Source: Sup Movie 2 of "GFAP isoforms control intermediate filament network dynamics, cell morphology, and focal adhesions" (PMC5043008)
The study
GFAP is the main intermediate filament protein of astrocytes. The authors express two isoforms, GFAPα and GFAPδ, which differ only in their C-terminal tail, and examine the filament network and cell behaviour.

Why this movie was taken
To follow GFAPδ over time in living cells. U343MG human astrocytoma cells were transfected with GFAPδ carrying GFP at its N-terminus. They were chosen because they move less than the U251MG cells used elsewhere. Single grey panel, apparently the GFP fluorescence, showing where the tagged GFAPδ is. Wide-field microscope, 40x objective, 37 °C. Imaging started 4 h after transfection and lasted 48 h. The printed clock (apparently h:min) runs from 00:00 to 47:30; 96 frames, about 30 min apart. Scale bar 20 µm.

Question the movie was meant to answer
How is GFP-GFAPδ distributed within the cells, and does this change over the two days after transfection?

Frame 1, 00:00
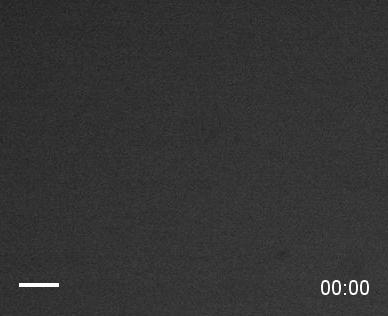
The astrocytoma cells in this field have not yet made a detectable amount of GFP-GFAPδ. Four hours after transfection no cell body or filament rises above the uniform background, even in the close-up. The cells are presumably attached here, but only the tagged protein gives contrast, so neither untransfected cells nor their own untagged filaments can be seen. Plasmid DNA probably still has to reach the nucleus in many cells, and transcription, translation and GFP chromophore maturation add further delay. Wide-field background could also hide a faint early pool.

Astrocytoma cells normally carry a network of intermediate filaments built from GFAP, vimentin and related proteins. GFAP pairs through its rod domain into dimers, which join into tetramers and then into filaments that resist mechanical strain and exchange subunits slowly. In other work, GFAPδ's alternative tail assembles poorly alone; it enters filaments made with GFAPα or vimentin, but in excess it can make the network collapse or aggregate. The GFP on the N-terminal head, a region needed for assembly, might add to this.

The recording therefore asks where newly made GFAPδ goes as its dose rises: into an extended network, a diffuse pool, or clumps. This frame serves as the baseline before expression.

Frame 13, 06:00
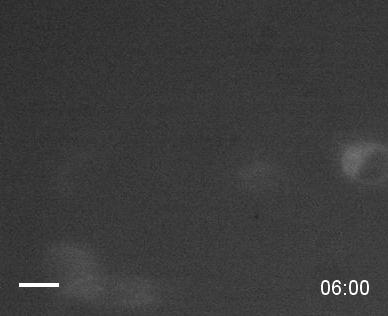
The astrocytoma cells have begun making GFP-GFAPδ, and they start at different times and rates. Nothing is detectable through 03:00. One cell is at most a trace at 04:00, is clear by 05:00 and is brighter at 06:00, about ten hours after transfection. A neighbour stays faint, while one or two cells lower in the field become visible mainly in the last hour. The stagger probably reflects how many plasmids reached each nucleus, and when.

In the brightest cell, the protein fills a crescent of cytoplasm beside a dark oval about 15 µm across, most likely the nucleus. GFP alone would enter the nucleus, so its exclusion suggests intact fusion protein, too large to pass the pores freely or already in assemblies. The crescent may be soluble subunits in the thickest cytoplasm or early incorporation into the dense perinuclear filament network. Neither filaments nor clumps are resolved, and out-of-focus blur could hide fine filaments.

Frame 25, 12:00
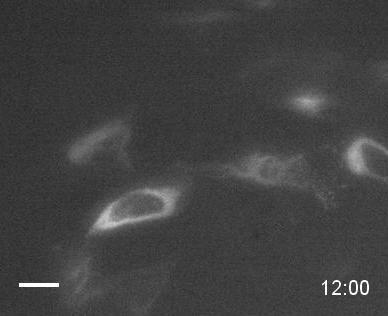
The astrocytoma cells keep adding GFP-GFAPδ and concentrate it around their nuclei, with the amount and layout differing from cell to cell. One cell goes from a barely visible ring at 07:00 to among the brightest at 12:00, its cytoplasm enclosing a dark oval nucleus. As it brightens, this cell narrows, turns and draws its signal into tapered ends, so it is still moving or reshaping. In the cell first seen at 05:00, the crescent now continues as a thin rim around the nucleus.

The slower central cell shows a fibrous, mesh-like pattern by 12:00, reaching into long processes, with grainy signal at one tip. This favours incorporation into existing GFAP/vimentin filaments, at least here, though individual filaments are not resolved. Above it, a diffuse patch at 09:00 contracts into a compact bright body by 12:00. That could be early network collapse or aggregation, but a thick or out-of-focus cell could look similar.

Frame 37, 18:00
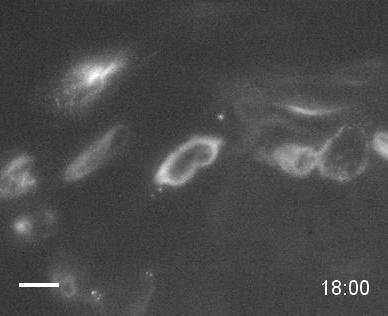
GFP-GFAPδ now forms a dense perinuclear cage in the brightest astrocytoma cell, which moves about 35 µm in six hours while its neighbours shift less. Its tapered ends shorten, and from about 15:00 its nucleus becomes indented on one side. The filament cage or actomyosin forces might be bending the nucleus, but this movie cannot separate them. A few specks appear at one end by 17:00, possibly small assemblies or material left behind.

The central cell retracts its long process by 18:00. On its opposite side, grains gather around a dark oval about 25 µm wide, then give way to a thinner, more continuous outline. The oval could be a large vacuole or an unlabelled neighbour that the cell wraps around.

A newly expressing cell appears near 15:00 and brightens quickly, with a fibrous periphery around a dense core, supporting network incorporation. The compact body noted at 12:00 has become a curved streak, which weakens the idea of a fixed aggregate.

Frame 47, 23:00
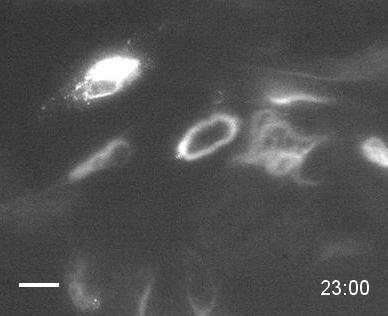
GFP-GFAPδ takes different forms in neighbouring astrocytoma cells, packing into a mass in one while staying spread out in others. In the late-starting cell, the fibrous periphery fades as a juxtanuclear mass brightens to saturation, mostly by 19:30; the nucleus beside it then becomes outlined, and separate grains line the cell edge by 23:00. This suggests that high expression overwhelms normal filament assembly, collapsing or fragmenting the network. Continued synthesis adds to the mass, and glare could hide remaining filaments.

The cell with the perinuclear cage keeps its smooth rim. Its nuclear dent is gone by 19:00; the nucleus narrows, then broadens again as the cell moves about 15 µm, mostly after 21:00. The cage therefore follows a deformable nucleus and does not fix its shape.

Between the caged and central cells, a faint veil brightens into looping, mesh-like arrays and comes to overlap the central cell. It starts beside that cell's bright body, so it is probably another weakly expressing cell, although a thin sheet of the central cell could look similar. Either way it favours network incorporation. The central cell's oval outline opens into two curved arms, which makes a closed vacuole less likely than cytoplasm wrapped around an unlabelled neighbour or gap.

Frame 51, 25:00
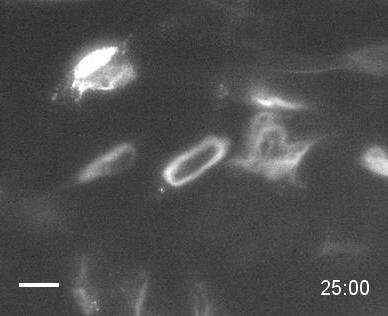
GFP-GFAPδ in the brightest astrocytoma cell is being gathered into a tighter body. Its saturated mass narrows from roughly 14 to 9 µm while staying about 25 µm long, and a dimmer, uneven, mesh-like zone appears along its other side, mostly by 24:00. Not all of the protein has therefore collapsed. The mass may be condensing, perhaps pulled together by motors or cross-linking, but rotation of the cell could also present it edge-on and uncover cytoplasm that glare had hidden.

The cell with the perinuclear cage moves about 13 µm, and its enclosed nucleus becomes longer and narrower, again with an unbroken rim. A speck at its front end travels with it and separates slightly from the cage, suggesting thin, otherwise unseen cytoplasm ahead. Specks behind it stay nearly in place, fitting material left behind or held in a trailing tail.

The central cell withdraws its lower curved arm and draws its protein into a straighter bundle, so arm retraction occurs without collapse. The looped cell overlapping it keeps its mesh around a dark oval, probably its own nucleus. A bright streak just above the loops marks a third cell, the one that first appeared as a diffuse patch at 09:00.

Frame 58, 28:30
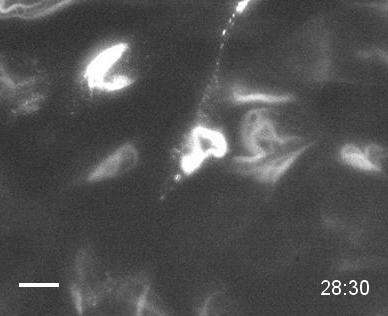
GFP-GFAPδ now collapses in the cell that had kept a smooth perinuclear cage. The cage is still a thin, elongated loop at 26:00; by 27:00 protein packs into one end, and by 28:30 the rim is thick and saturated. Its dark opening shortens from about 22 to 9 µm, too much for simple nuclear shrinkage: the cage may be closing over the nucleus or slipping off it, or the cell may be rounding up. Continued synthesis and network contraction could both contribute. Specks beyond both ends suggest thin cytoplasm outside the cage. The long beaded strand leads to a brighter beaded body at the field's edge, so it is more likely a neighbour's process than this cell's own.

In the brightest cell, the mesh-like zone condenses into a second saturated arm, mostly by 27:00, leaving a dark notch that is probably the nucleus. This favours condensation over the rotation suggested earlier.

The looped cell and the central cell's straight bundles are now divided by a dark gap, which supports two overlapping cells. Both stay dim and open, and a newly visible neighbour shows wavy bundles. Collapse is therefore not universal and may depend on dose.

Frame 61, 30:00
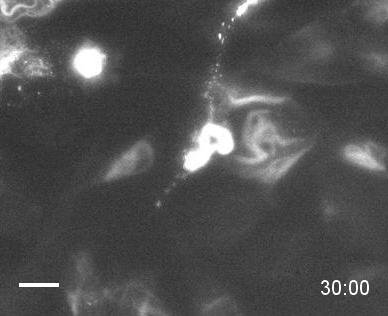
The brightest astrocytoma cell abruptly rounds up. Its two-armed mass is unchanged at 29:00, shorter and thicker at 29:30, and by 30:00 a saturated, nearly round body about 15 µm across. Half an hour is fast compared with the hours of condensation before it, so the whole cell has probably lost adhesion and contracted. Entry into mitosis or early cell death would both do this; no division or fragmentation is visible yet. Glare from a thicker cell could hide a nucleus where the notch was.

The former cage keeps closing: its opening shrinks from about 9 to 4 µm, now too small to outline a whole nucleus. Specks still extend beyond both ends, favouring network collapse within a cell that keeps thin processes over whole-cell rounding.

At the field's edge, another cell comes into view with bright, mesh-like protein beside a grainy zone and no compact mass yet. The looped cell, the central cell's bundles and the wavy-bundled neighbour all keep their open arrays, which still fits dose dependence.

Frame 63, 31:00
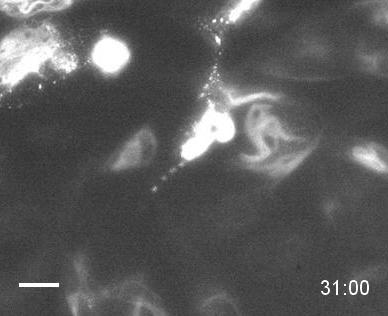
The rounded astrocytoma cell stays round for a second half-hour and more, neither dividing nor respreading, so mitosis and early death both remain possible. Its saturated outline widens from about 15 to 18 µm, through swelling or stronger glare. At 30:30 a dim lobe protrudes from one side and is gone by 31:00, perhaps a bleb, which either fate could produce.

This cell moves about 11 µm, and the edge cell's grainy zone and outlying specks shift similarly in the same direction. A loosely attached cell could be carried along by its neighbour, or a local pull on the cell layer could move both. As the edge cell comes further into view, parts of its GFP-GFAPδ saturate beside bright grains and a mesh-like zone, so collapse here is incomplete.

The former cage has almost closed, its opening now about 2–3 µm, while specks persist along both processes. The looped cell keeps its loops, and the central cell's bundles beneath it stay straight and open.

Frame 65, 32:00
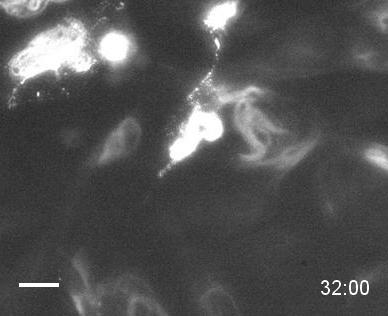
The rounded astrocytoma cell now looks more like a dying cell: its GFP-GFAPδ core shrinks from about 18 to 15 µm while dim, blurred lobes extend from one side. They are probably blebs holding less of the protein, though part of the cell could be out of focus. After two hours it has neither divided nor respread, but prolonged mitosis is not excluded.

The edge cell moves about 10 µm toward it, mostly after 31:30, trailing a beaded strand. Nearby specks barely follow, so carriage by a shared pull on the layer now explains less than the cell's own movement.

The former cage keeps its tiny opening, but its lower beaded process shortens from about 21 to 10 µm as the body advances and the beads crowd together: the cell withdraws a process while its network stays collapsed. The streak-shaped cell above the loops kinks at 31:30 and buckles by 32:00, suggesting that it is losing tension or starting to retract. The looped cell narrows and shifts toward it without collapsing, while the central cell's bundles stay behind.

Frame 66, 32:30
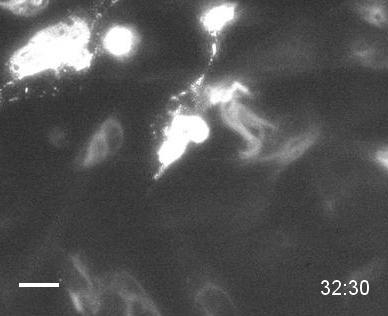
GFP-GFAPδ now compacts in the streak-shaped cell that lies across the looped cell's upper end. Its streak, which had been about 25 µm long, thickens within half an hour into a saturated patch about 17 µm long, ending in a sharply kinked strand; the loops below stay dim and extended. This is too fast for synthesis alone, so filaments are probably being gathered or folded as the cell retracts, although thickening or refocusing could add brightness. The streak was already dense and brighter than the loops, so this collapse does not argue against dose dependence.

The former-cage cell, the left-hand faint neighbour and the looped cell's upper end all shift about 6–8 µm the same way, while the central cell's bundles barely move and draw apart from the loops. A local pull may therefore be acting on the upper group, and the separation confirms that loops and bundles belong to different cells. The former cage's opening is now only a faint dimple. The rounded cell's lobes disappear without fragmentation or division, fitting transient blebs.

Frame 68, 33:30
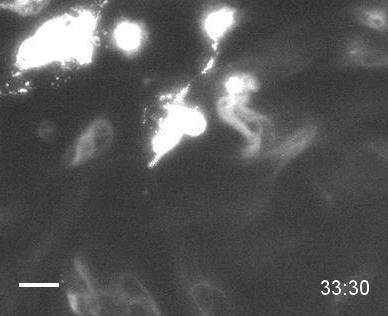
The streak-shaped cell appears to round up on top of the looped cell and pull away from the former-cage cell. By 33:00 its patch and kinked strand have become a saturated, rounded body about 9 µm wide, with a dim lobe beside it. By 33:30 the body lies about 8 µm farther from its neighbour and the lobe is brighter. Loss of adhesion followed by recoil could explain this sequence, and the lobe may be a bleb or cytoplasm still filling with protein. The looped cell's bundles below bend but stay extended, so its own network has not collapsed. The central cell is now a separate, elongated bundle that dims slightly, with no sign of condensing.

The former-cage cell withdraws its upper process and loses its last dimple, while the beaded strand from the cell above bends toward that process, suggesting a mechanical link. The edge cell's mesh-like gaps largely saturate through continued synthesis or condensation, although glare may hide remaining gaps. The rounded cell still neither divides nor respreads after 3.5 hours, making ordinary mitosis less likely.

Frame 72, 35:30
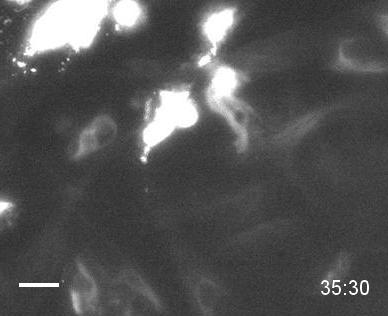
GFP-GFAPδ consolidates in the rounded body at the looped cell's upper end, while the bundles below remain open. Between 33:30 and 34:00 the body and its dim lobe become one saturated mass about 13 µm across, then change little. The lobe therefore probably belonged to the former streak-shaped cell and filled with protein. The looped cell's bundles straighten as it and the body shift about 4 µm together, so the two adhere or overlap closely, and the looped network still spans its own cell.

The central cell's bundle lengthens, thins and loses over a third of its brightness. This weakly expressing cell is spreading its network out rather than condensing it, though drifting out of focus could add to the dimming.

The former-cage cell draws its upper process into the mass, and the cell above shortens and thickens its beaded strand. Their gap widens from about 8 to 14 µm, suggesting that any mechanical link proposed earlier has loosened or broken.

The rounded cell, still undivided after 5.5 hours, comes to abut the edge cell as both move the same way. That makes ordinary mitosis still less likely, but its lack of fragmentation leaves death unproven.

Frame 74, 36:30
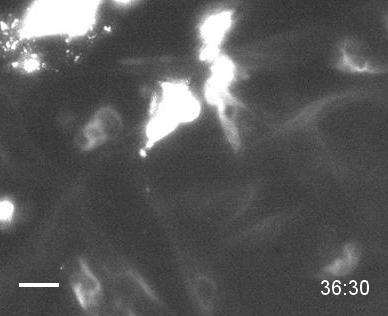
GFP-GFAPδ compaction now reaches the looped cell itself. A second saturated lobe forms beneath the rounded body, so the bright region grows from about 13 to 25 µm long, mostly after 36:00, taking over the upper part of the loops. Synthesis alone seems too slow for this; filaments are probably being drawn in and packed, although glare from the overlapping body may widen the mass. The lower bundles straighten and stay open, with their far end nearly in place, so contraction may be pulling on a network still anchored below. The rounded body also touches the cell above, whose beaded strand has merged into its own mass.

Two faint cells on the far side brighten: one concentrates its arc into a bright streak, the other becomes denser. Dim cells can therefore condense too, weakening simple dose dependence. The central cell's bundle instead thins further and fades. The left-hand faint cell keeps its nuclear outline beside a reshaping loop. The rounded and edge cells shift together and the rounded one nearly leaves the field, its fate unresolved.

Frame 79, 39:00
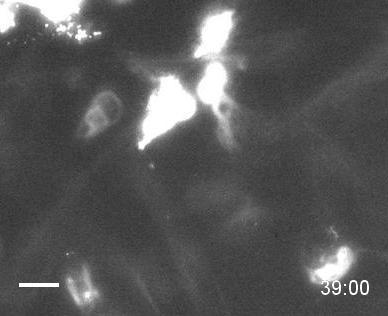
GFP-GFAPδ now condenses in the dim far-side cell that had begun to brighten, repeating the earlier collapse pattern. Over 2.5 hours its patch becomes a largely saturated, curved mass about 24 µm long, with a mesh-like zone along the inner side. A kinked strand outside it brightens from 37:00, probably a remnant in a thin process. The gradual rise fits continued synthesis plus packing. The left-hand faint cell stays dim and keeps its nuclear outline and loop, so dose remains a plausible contributor.

Where the looped cell and the rounded body overlap, compaction stops spreading: the saturated part separates from the cell above by 38:30, while the lower bundles stay open. The two masses had met, but evidently had not fused. The central cell's bundle has almost faded out by 38:00 without condensing, as its cell thins or leaves focus.

A speck below the former-cage cell moves steadily about 12 µm toward it, suggesting transport or retraction within a thin, otherwise unseen process. The other far-side cell is gone from this field by 37:00. The wider recording of the same cells (Sup Movie 1) shows its streak retract within half an hour into a compact round body with a dim halo just beyond the edge, so it condensed and rounded up.

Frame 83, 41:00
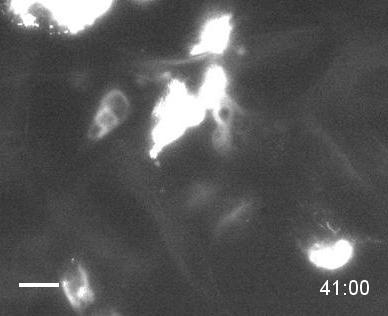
GFP-GFAPδ finishes compacting in the far-side cell while a dimmer cell keeps its network open. In the far-side cell, the mesh-like inner zone persists through 40:30, then largely disappears as the mass becomes a saturated, bean-shaped body about 22 µm long by 41:00. Packing probably adds to continued synthesis, although glare may hide remaining mesh. Thin kinked strands outside the mass remain, so collapse does not gather every assembly.

The left-hand faint cell brightens slightly yet still outlines its nucleus and a separate loop about 8 µm across, which still fits dose dependence.

In the looped cell, the lower bundles shorten into a rounded, diffuse lobe below a dark hole about 5 µm wide, too small for a whole nucleus and perhaps a vacuole. The network below is therefore being rearranged without condensing.

The former-cage cell shifts about 7 µm and abuts the saturated body over the looped cell from 40:00; fusion cannot be judged through the saturation. Its tip advances toward the speck more than the speck moves, so retraction of a process explains less of their approach here.

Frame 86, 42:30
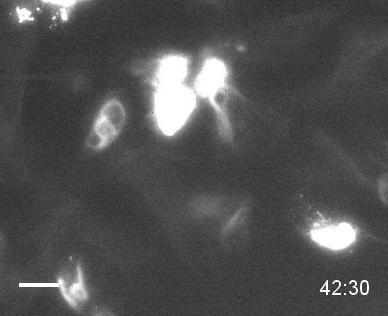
The cell above lunges toward the former-cage cell, showing that an astrocytoma cell whose GFP-GFAPδ has collapsed can still move fast. Through 41:30 its body stays put, with a thin strand running from it to a dim, fan-shaped area, probably its leading process. The body then travels several micrometres along that line by 42:00 and about 20 µm more by 42:30, rounding as it abuts its neighbour. An advance followed by a jump suggests the front anchors first and actomyosin contraction, or release of the rear, moves the compact mass; elastic recoil of a detaching cell is also possible.

The former-cage cell retracts its lower tip by about 10 µm, mostly in the last half-hour, and a narrow gap reopens beside the saturated body over the looped cell, so those two had touched rather than fused.

The looped cell's diffuse lobe draws out into a tapered, fibrous strand, so its network there remains extensible. The left-hand faint cell brightens by more than half and sharpens its loops without collapsing.

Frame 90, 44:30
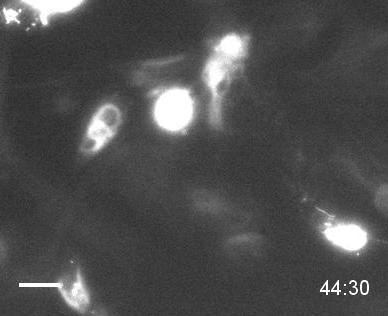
The saturated mass over the looped cell comes apart, showing that it probably held two overlapping cells. It has two lobes at 43:00; by 43:30 a ball about 10 µm across lies roughly 17 µm from the rest. The ball resembles the body that rounded up at 33:00–34:00, so the former streak-shaped cell is probably sliding off. The looped cell's part dims by 44:30 into a mesh-like zone joined to the fibrous strand. Some mesh had therefore been hidden under the combined glare, although real loosening of this network is also possible.

The former-cage cell and the cell that lunged onto it become a single saturated body within half an hour, shortening from about 40 to 26 µm and rounding to about 20 µm by 44:30. Stacking, fusion or engulfment could explain this; rounding suggests weakened adhesion, without proving mitosis or death. A dim bundle left above is probably a retained process or a neighbour previously hidden by glare.

The left-hand faint cell keeps its nuclear outline, but the zone between its loops begins to saturate from 43:30, so its network is starting to pack locally.

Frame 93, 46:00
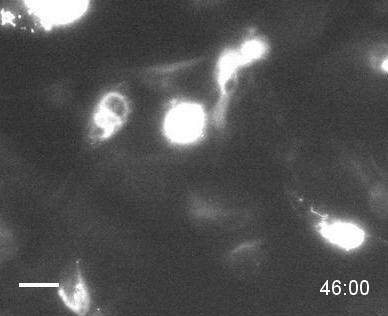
GFP-GFAPδ in the looped cell packs again beside the rounded body. The body moves about 11 µm in all but stays in contact. The mesh-like zone behind it saturates between 45:00 and 45:30, and a bright neck joins the two by 46:00. Such a quick return suggests that filaments already present were drawn together, though thickening, refocusing or renewed overlap of the two cells could contribute. Below, the small dark hole and fibrous strand persist, so part of the looped network remains uncondensed.

The left-hand faint cell condenses further: the saturated region between its loops has spread by 45:30 and its lower loop partly fills, while the upper ring stays open. Gradual brightening beforehand fits accumulating protein reaching a packing threshold, although network contraction alone could do this.

The merged round body drifts about 8 µm, still about 20 µm across and undivided, leaving its fate unresolved. The far-side mass and its kinked strands change little, suggesting that this collapse is stable.

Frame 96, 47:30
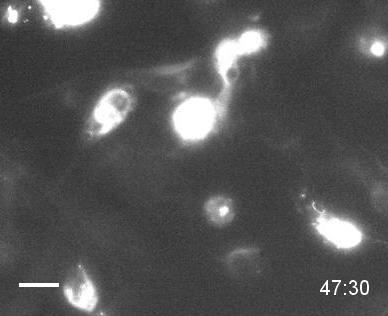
GFP-GFAPδ abruptly concentrates in a previously dim cell below the merged round body. Its faint, elongated patch becomes a bright clump by 46:30; by 47:00 a compact spot about 5 µm wide sits within a diffuse disc about 15 µm across, which persists at 47:30. The cell has probably detached and rounded, leaving some protein outside the clump, though refocusing or a drifting cell landing here could look similar. A cell entering from the far edge shows the same spot-and-halo pattern.

The left-hand cell continues condensing more gradually: the packed zone between its loops spreads while its nuclear outline stays open. The looped cell keeps its packed upper part and fibrous strand, joined to the rounded body, and the still-undivided merged body now touches the strand.

Over two days, GFP-GFAPδ thus progresses from perinuclear or network-like distributions toward dense masses in many cells, asynchronously, at times within half an hour. High expression probably contributes, but some dim cells condense while at least one, the central cell, thins and fades without condensing. Without a tagged GFAPα control here, isoform, dose and GFP-tag effects cannot be separated.

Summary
Astrocytoma cells build intermediate filaments from GFAP, vimentin and related proteins. The tagged GFAPδ presumably joins this network as it is made. None is detectable through 03:00; cells then switch on asynchronously, one clearly by 05:00. The protein is first excluded from nuclei, spreading around them or into mesh-like bundles and processes (12:00–25:00). Dense masses appear in one cell by 19:30. A smooth perinuclear cage thickens from 27:00 and has nearly closed by 31:00. A streak-shaped cell collapses and appears to round up at 32:00–34:00 on top of a looped cell, whose own network packs at 36:00–36:30. The far-side cell condenses at 36:30–41:00, and the left-hand faint cell brightens from about 41:00 and starts to saturate at 43:30. Continued synthesis and packing of filaments probably both contribute. Compaction is uneven: mesh, strands and specks often persist beside masses, and the dim central cell fades by 38:00 without condensing. Cells with collapsed networks can still move, as in the lunge at 42:00–42:30. Others round up, one at 29:30–30:00, with no division or fragmentation seen.

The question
The movie answers this partly. GFP-GFAPδ does change distribution: it is undetectable at 00:00; at 25:00 a perinuclear cage and open mesh coexist with one condensed mass; at 32:30 and 39:00 more cells hold saturated masses; at 47:30 most bright cells do. The left-hand cell shows the sequence most simply, with open loops at 39:00 and a packed zone at 47:30. These frames are an unchanged part of the Sup Movie 1 field, where the saturated area also grows, from about 0.1% at 12:00 to 1.4% at 25:00 and 5.8% at 47:30. This agrees with other astrocytoma work, in which recombinant GFAPδ collapses the network (PMC5675697) and the network tolerates only a limited share of GFAPδ (PMC8748899). Saturation and wide-field blur prevent telling aggregates from tightly bundled filaments or thickened cells. Cells also overlap, enter and leave. Endogenous filaments are unseen and no GFAPα control is included, so the cause of the change, whether isoform, dose or tag, stays unanswered.

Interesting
1. The perinuclear cage follows a nucleus that bends and elongates (15:00–25:00), then closes (26:00–33:30). It might squeeze the nucleus or slip off it. I am confident the cage closes but unsure where the nucleus goes. Confocal imaging with a nuclear marker would show this, with actomyosin inhibition to test the force.

2. Three cells overlap at the centre and behave differently. The streak-shaped cell collapses within about an hour (32:00–33:00), the looped cell beneath packs at 36:00–36:30, and the central cell stays extended and fades. When the first two separate (43:00–43:30), mesh shows in the looped cell, then saturates again by 45:30. Reversible packing is possible, but uncovering of hidden mesh explains much of it. Membrane labels in a second colour, plus photobleaching of the mass, would separate these ideas.

3. Collapse precedes rounding in some cells. The one that rounded at 30:00 stays round and undivided to the end of the wider recording, over 17 hours, which argues against ordinary mitosis. Toxicity or mitotic arrest could explain this; the order is visible, causation is not. Chromatin and caspase reporters, with dose-matched GFAPα and GFP-only controls, would test it.

